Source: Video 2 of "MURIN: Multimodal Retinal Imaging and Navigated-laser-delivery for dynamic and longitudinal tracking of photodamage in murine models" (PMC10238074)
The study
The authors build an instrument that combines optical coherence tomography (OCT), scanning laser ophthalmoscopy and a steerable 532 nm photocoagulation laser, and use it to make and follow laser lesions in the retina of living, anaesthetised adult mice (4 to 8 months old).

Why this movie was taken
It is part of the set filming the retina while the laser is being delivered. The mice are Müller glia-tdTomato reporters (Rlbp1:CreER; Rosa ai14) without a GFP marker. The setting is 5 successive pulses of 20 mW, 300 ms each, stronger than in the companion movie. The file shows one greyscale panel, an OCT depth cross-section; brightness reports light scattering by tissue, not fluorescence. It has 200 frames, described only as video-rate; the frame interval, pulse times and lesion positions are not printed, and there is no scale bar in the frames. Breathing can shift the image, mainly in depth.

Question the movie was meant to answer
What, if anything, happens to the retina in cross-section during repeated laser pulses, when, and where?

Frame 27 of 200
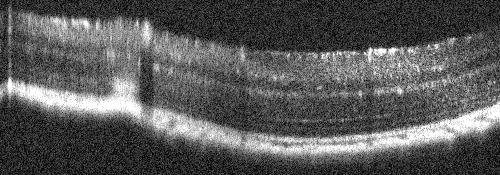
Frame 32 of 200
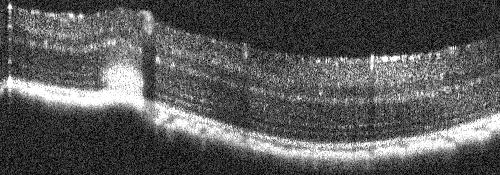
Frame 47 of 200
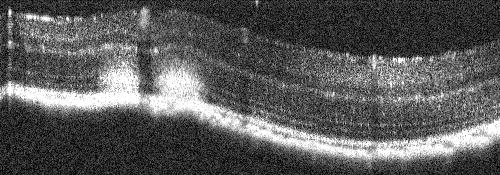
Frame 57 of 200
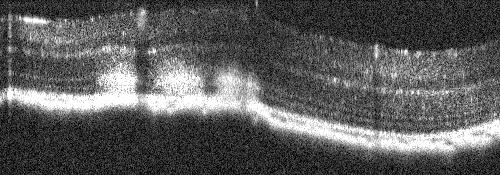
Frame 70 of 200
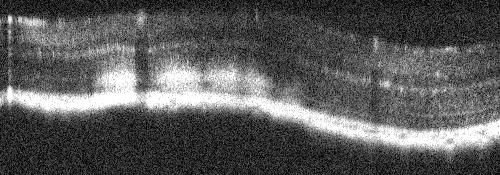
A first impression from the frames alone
Each pulse pushes the eye wall toward the vitreous; the lift leads the coagulation, is wider than the burn and hardly relaxes. Seen: between frames 25 and 27 the RPE beside the large vessel jumps toward the vitreous when the first scattering focus is still small and narrow. The focus takes until about frame 32 to become a full dome, but most of the lift is already there by frame 27. The lift also reaches well beyond the burn, as a ramp more than one burn-width long on the far side. The raised region then extends with every new burn (frames 46, 57, 71, 90) and persists as an arch to frame 200. Established: thermal expansion is reversible and should relax on cooling, whereas heat-shrunken collagen is lasting. Inference: a deep, broad mechanical response (choroid, Bruch's membrane or sclera) starts before the photoreceptors finish coagulating. The background does not predict it. A whole-eye tilt triggered by each pulse could add to it but would not bend the wall locally.

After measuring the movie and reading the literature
Laser burns bend the mouse eye wall inward
In one mouse eye, each of five strong laser pulses bent the back wall inward by tens of micrometres within about a tenth of a second, and about 95% of the accumulated bend remained when the movie ended nearly four seconds later; the bending itself is already reported by the authors.

What cannot be tested comes first: the sclera is out of view, laser triggers and temperature were not recorded, there is no control eye, and no second eye was filmed at this dose. The bend is seen; its cause is not.

With every one of five pulses in this one eye, the back wall bends toward the vitreous. I traced the outer edge of the RPE/choroid band in all frames. Under the first burn it rises 31 pixels by frame 27 and peaks near 40, about 110 micrometres by my calibration from Figure 6. At frame 27 the unburned far retina has hardly moved, and a line fitted there predicts under 1 pixel at the burn. A local measure immune to shift and tilt steps up at all five pulses. Each increment follows its burn and is wider than it.

Lift reaches 80% of its plateau before outer-retinal scattering does, by a median of 0.7 to 2.2 frames (25 to 80 ms). This is clear in four pulses and marginal in the third, where a saturation-based measure shows no lead. Which starts first is unresolved, because the first frame of a pulse is smeared. Heat moving inward from pigment would give the same lag.

The bend is not fully lasting. Each increment loses 6 to 30% by chord correction and 22 to 44% by local curvature. After the fifth pulse, however, the accumulated bow keeps 95% of its height over 3.8 seconds with all three reference chords. Retinal thickness changes by at most 5 pixels, so the retina is mainly carried, although for the last two pulses that change is not negligible beside the lift. The 6 mW burns of Video 1 show no bow. Video 4 looks stepped by eye, but my measurement did not separate burned from unburned slices, so it is not counted.

The paper already reports this event: bowing 'from local heating and expansion of the underlying retinal structure', shown in Figure 6. What remains is the kinetics and a doubt about expansion as sole cause, since expansion should give micrometres and reverse. The in-pulse OCT papers I opened describe submicrometre or gradually reversing motion. Shrinkage of heated collagen would fit, as might deep swelling; neither was tested. My searches found no report of lasting wall bending, but the key 2012 paper could not be opened. Single pulses imaged through to the sclera, with albino and post-mortem eyes, would decide it.

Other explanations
1) Pure thermal expansion (authors' wording). For: onset with each pulse, and 6-30% (chord) or 22-44% (local curvature) relaxation. Against: size, and 95% of the bow kept. As sole cause 10%; as a part, likely.

2) Choroidal swelling, effusion or gas. For: broad dome, persistence. Against: no dark cleft or vapour cavity seen below the RPE. Signal below the burns is too weak to exclude deep fluid. 25%.

3) Rigid motion or tilt. Against: far field still at frame 27; a breathing-like shift changes shape by only about 1 px; the local measure immune to shift and tilt still steps at 5 of 5 pulses. Below 3% as sole cause.

4) Optical path or scan artefact. Against: size, persistence, ILM and RPE move together, vessels keep their places. Below 3%.

5) Muscle or other tissue reaction. Against: increments track each burn. About 5%.

6) Collagen shrinkage, preferred, 45%; the remainder is unknown wall change.

The lead over scattering needs no separate mechanism: heat reaches the outer nuclear layer after RPE/choroid.

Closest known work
Nearest: PMC10238074 (source, opened): same data; reports the bowing, ties it to heating and expansion and says flattening accompanies scattering. Left as new: only the kinetics, retained fraction and the argument against expansion as sole cause, from one eye.

PMC4894600 (opened in passages): ex vivo pig retina, OCT during photocoagulation; submicrometre displacements at or below 200 mW, reversing from expansion to constriction in class 1; at higher power 67.5% of spots could not be measured correctly. Differs in tissue, scale and no wall bowing in passages read.

PMC11965573 (opened in passages): living rats, 10 ms non-damaging pulses; expansion returns gradually toward baseline, confined below the inner segments in normal retina.

PMC3342180 (Mueller 2012; could not be opened): nanoscale axial displacement during coagulation, known only through citations; it could hold relevant results.

Searches for laser shrinkage or inward bending of choroid/sclera gave no match.

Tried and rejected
Rigid shift and tilt as cause: rejected. Repeated frames: none. 'Lift starts before coagulation': not resolved in pulses 1-3. 'Hardly relaxes': narrowed, since each pulse's increment loses 6-30% by chord and 22-44% by local curvature. Lead by saturated-pixel fraction: fails for pulse 3. Video 4 as a measured repeat: rejected; departure from a parabola was high in slices 27-31 (rms about 5-7 px) but also in some slices where I had no independent lesion label (14: 4.8, 18: 3.2). Inner-bright-line thickness: discarded, jumps between layers. Six burns: rejected, the notch in burn 3 is a vessel shadow. Uncorrected lift falls after frame 90 partly from eye drift.

